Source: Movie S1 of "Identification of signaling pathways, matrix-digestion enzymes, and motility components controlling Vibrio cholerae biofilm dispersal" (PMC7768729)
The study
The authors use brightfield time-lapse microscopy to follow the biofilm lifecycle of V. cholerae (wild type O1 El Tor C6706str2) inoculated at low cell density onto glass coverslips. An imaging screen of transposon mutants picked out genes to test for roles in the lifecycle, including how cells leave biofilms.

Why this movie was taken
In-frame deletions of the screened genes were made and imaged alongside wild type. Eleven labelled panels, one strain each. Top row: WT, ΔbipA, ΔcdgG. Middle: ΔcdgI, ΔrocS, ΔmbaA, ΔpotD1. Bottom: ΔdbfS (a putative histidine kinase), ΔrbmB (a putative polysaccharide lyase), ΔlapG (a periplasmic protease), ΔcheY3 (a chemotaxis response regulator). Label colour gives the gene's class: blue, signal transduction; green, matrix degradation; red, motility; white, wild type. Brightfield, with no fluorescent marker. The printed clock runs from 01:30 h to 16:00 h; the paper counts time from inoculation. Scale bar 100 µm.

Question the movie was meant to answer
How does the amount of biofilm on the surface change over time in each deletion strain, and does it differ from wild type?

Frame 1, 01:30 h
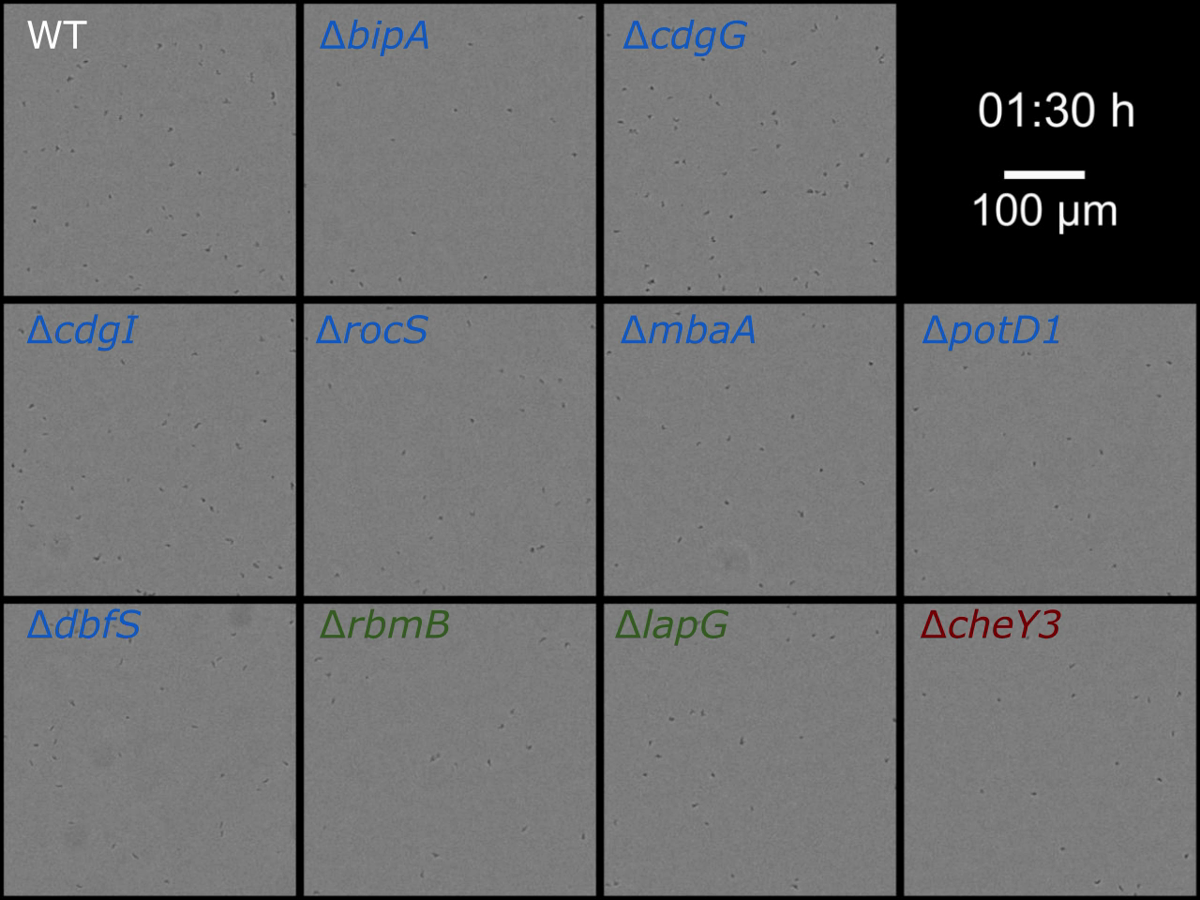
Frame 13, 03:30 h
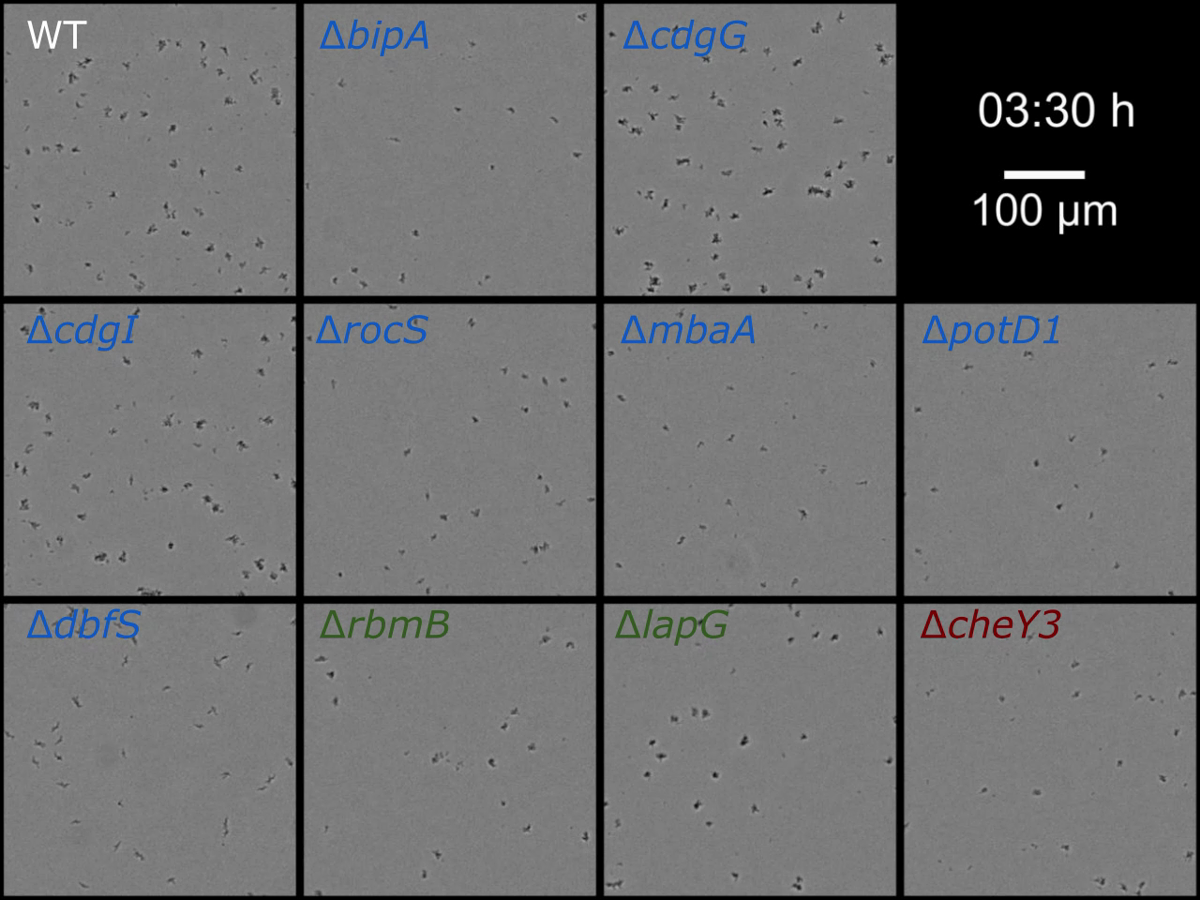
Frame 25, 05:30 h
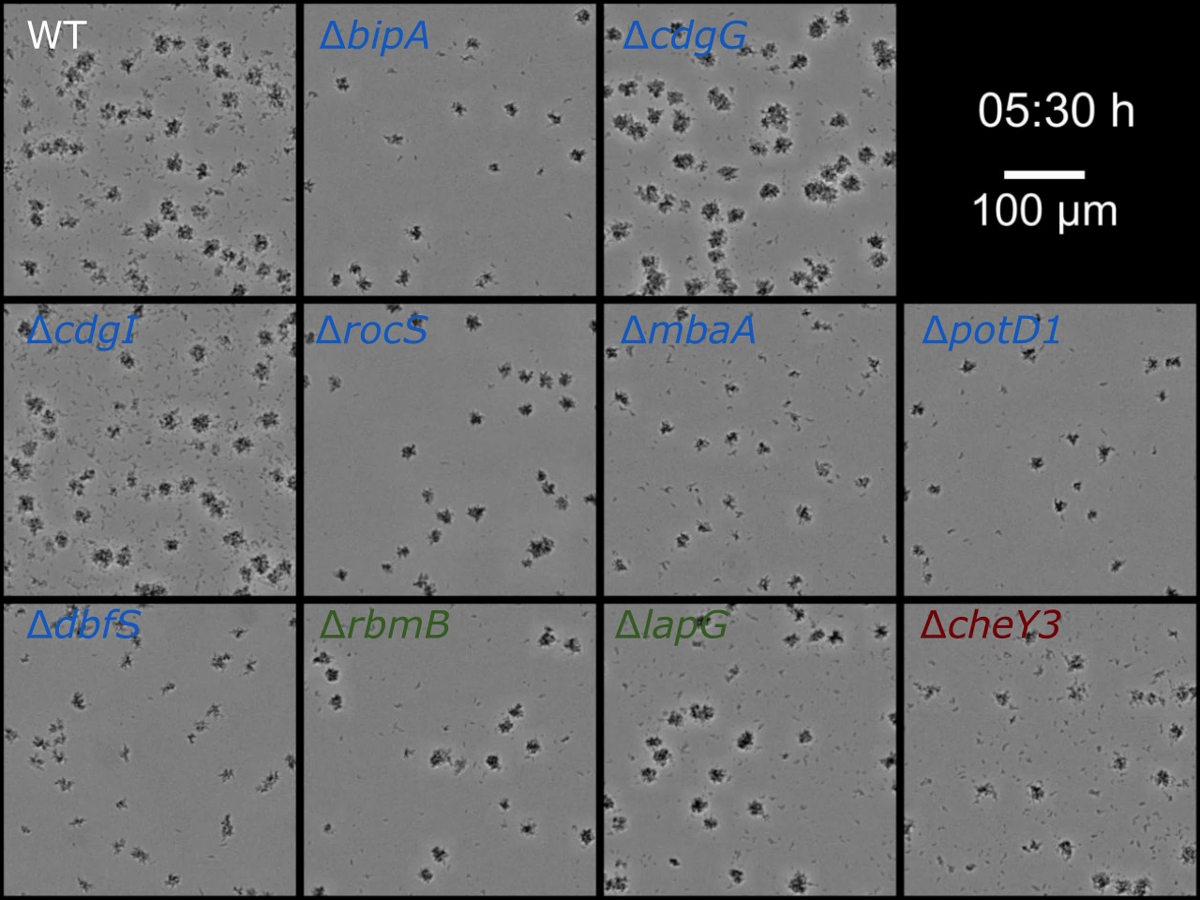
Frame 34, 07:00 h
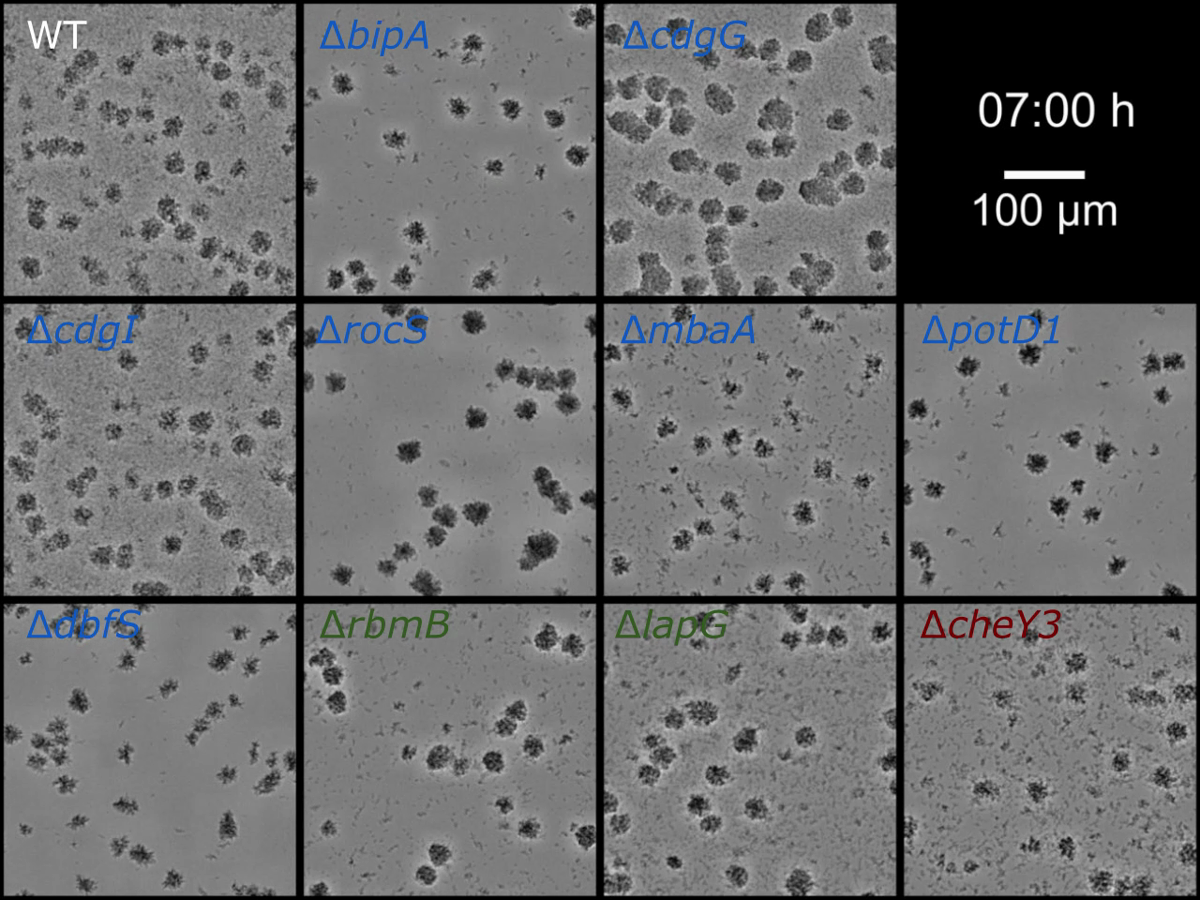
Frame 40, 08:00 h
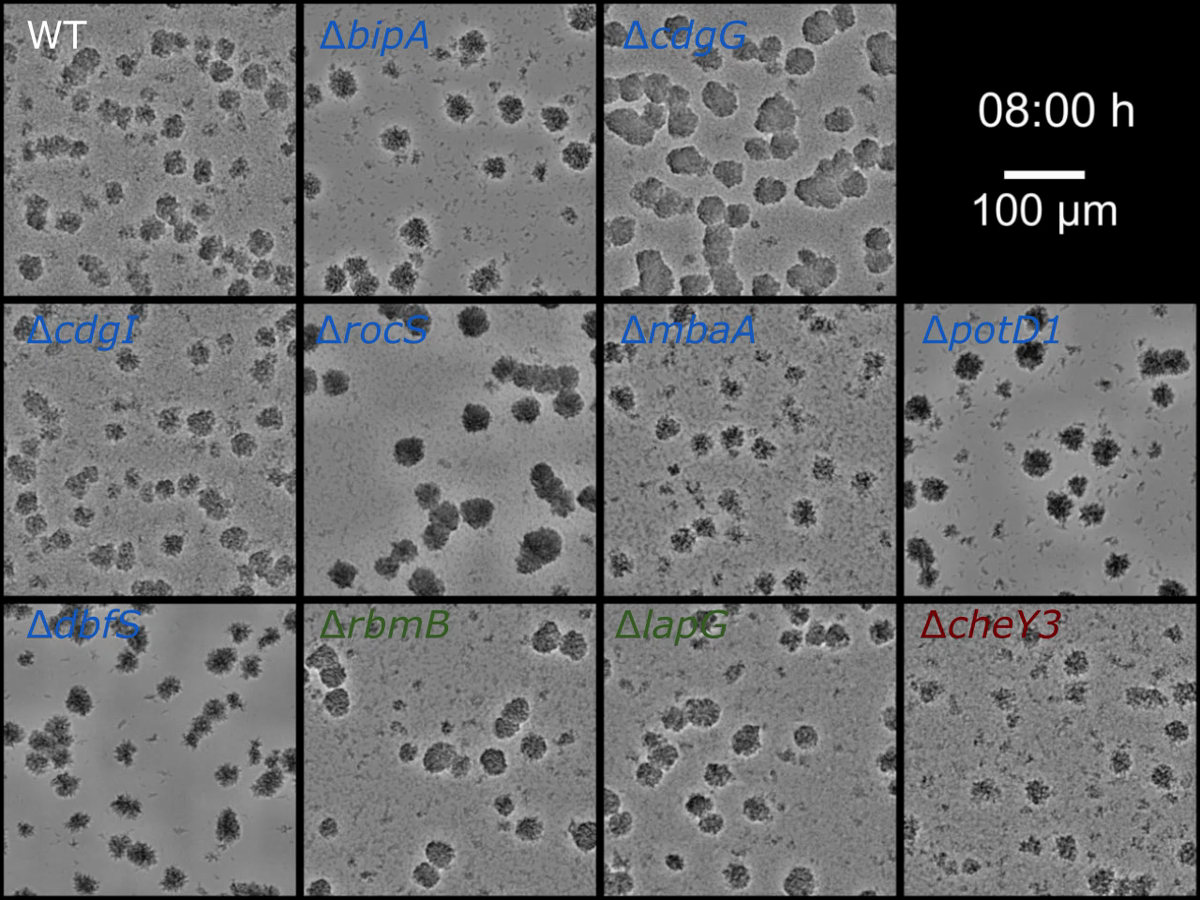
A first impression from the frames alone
ΔdbfS founders are elongated before any biofilm exists and grow as thin bent threads. Seen: ΔdbfS founders look thinner and longer than those of other strains at 01:30. By about 03:30 they form short, bent or branched threads where other strains form compact dots, and they thicken into irregular, star-like clumps by 05:30. Known: in other work loss of DbfS raises VPS and peptidoglycan-synthesis genes. Inference: the sensor may also affect cell length, daughter separation or early adhesion, so part of the later retention could come from cell form or entangled chains rather than a missed dispersal signal. The background does not explain a shape defect at this stage.

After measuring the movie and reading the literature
Cholera mutant starts its biofilm as long threads
In one filmed field, cholera bacteria lacking the sensor DbfS look roughly one and a half times longer than normal when first stuck to glass (15 of 30 clearly rod-like, against 34 of 286 in ten other strains) and then grow for about two hours as thin, kinked threads.

The controls that would decide this were not filmed: there is one ΔdbfS field, no complemented or ΔdbfS ΔdbfR strain at this stage, and no stain. What follows is a strong difference in one field, with its cause open.

The first reader saw something real. At 01:30 h, before any cluster exists, 15 of 30 objects in the ΔdbfS panel are clearly rod-like (aspect ratio above 2), against 5 of 54 in wild type and 34 of 286 across all ten other strains; at 02:30 h it is 21 of 29 against 60 of 332. Blur-corrected founders measure about 5.5 µm against 2.5-3.9 µm, though the ratio to wild type has a wide interval, 1.02-1.92. An independent ellipse fit gives larger absolute lengths but the same ranking. By 03:30 h many are kinked or branched lines.

Simple artefacts fit poorly. Blurred ΔdbfS objects at 02:30 h stay longer than sharp wild-type ones; threads point in all directions, and across other panels neither darkness nor halo predicts shape. Some measurements weaken the case at 01:30 h: the excess is clear only at middle darkness, the smallest objects hardly differ, heavy blur lets ΔrbmB catch up by one method, and the founders are faintest, with no more integrated darkness than others.

So the threads may be long cells, unseparated daughters, or normal cells lying flat with daughters pinned in line; septa are invisible at 1.27 µm per pixel. The pose reading is weakened because wild-type founders do not become long at any of three times, and because ΔrocS, with even fewer newcomers, looks ordinary. It is not excluded.

A cell-form change is plausible. Without DbfS, DbfR is phosphorylated. Later work on this mutant reports slow growth, raised vps and peptidoglycan-synthesis expression and many non-moving cells. In E. coli, over-active PhoQ/PhoP blocks division, but DbfS is not functionally equivalent to PhoQ. These are parallels, not tests.

The reader's second step, that thread form helps retain the mature biofilm, is not supported: by 05:30 h colonies have ordinary length and are rounder, and removing CdgL restores dispersal.

All source figures and supplementary figures were viewed; none shows early ΔdbfS cells. The decisive test is membrane-stained single cells of WT, ΔdbfS, ΔdbfS ΔdbfR, ΔdbfS lacking vps or cdgL, and the complemented strain, before and after landing. Long cells in liquid without vps would point to division or envelope; normal ones to matrix or adhesion.

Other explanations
1. Flat pose or tight early adhesion, cells of normal length (about 30%). For: longer but fainter objects without more integrated darkness; few newcomers (0.23 per founder vs WT 0.72). Against: 49 tracked WT founders do not become long at any of three times (median maximum aspect ratio 1.60 vs 2.42 in 26 ΔdbfS founders); ΔrocS, a c-di-GMP phosphodiesterase mutant with fewer newcomers still (0.17), has ordinary aspect ratio.
2. Focus or well effect (about 15%). For: ΔdbfS objects are thinnest and faintest at frame 1, uneven excess by darkness bin, one field per strain. Against: rocS is nearly as faint at 1.45; across other panels aspect ratio does not follow peak darkness or halo (Spearman 0.08, 0.05); darkness equals WT by frame 7 (29 vs 30) when the gap is larger. True optical defocus was not simulated.
3. Slow growth or growth stage alone (about 5%). For: ΔdbfS darkness rises 16-fold to 05:30 h vs 24-fold in WT. Against: mbaA (14-fold) and potD1 (18-fold) are similar and not elongated; objects of 12-16 px at frame 7 still differ, 2.27 vs 1.46.
4. Chance or segmentation (about 3%). Against: a second method agrees and both halves of the field agree.

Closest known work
PMC12714742 (opened) is nearest: same mutant, with slow growth, raised vps and peptidoglycan-synthesis expression, less motility, many non-moving cells, wrinkled colonies, and dispersal restored by cdgL loss. Left as new: elongated founders and thread-like early colonies, not found in the passages searched; its supplementary figures were not accessible.
PMC4974570 (opened): over-activated PhoQ/PhoP in E. coli blocks division through QueE and makes filaments. Same kind of idea; different system and far longer cells. The source shows DbfS is not functionally equivalent to PhoQ (Fig. S2).
PMC11142719 (abstract only): QueE at the division site.
PMC5636140 (opened): vc1639 mutant transcriptome; no shape result in passages read.
PMC8989286 and PMC7695739 (abstracts only): VarA-CsrA and VxrAB alter V. cholerae shape or curvature, so regulator-linked shape change is known in the species, not for DbfS.

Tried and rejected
The first segmentation script returned nothing and was rewritten. Added blur, halo, peak darkness, area bins, split field and orientation did not remove the difference, with the exceptions listed under observation (darkness bins, small objects, 1.7 px blur at frame 1 against rbmB). A second method, ellipse fitting at fixed positions with and without blur, was added on checking and agrees. Pivoting WT founders were tested and not supported. All-object medians after frame 13 are diluted by newcomers in other strains, so late comparison used tracked founders. Thread form as a cause of retention was rejected as unsupported.

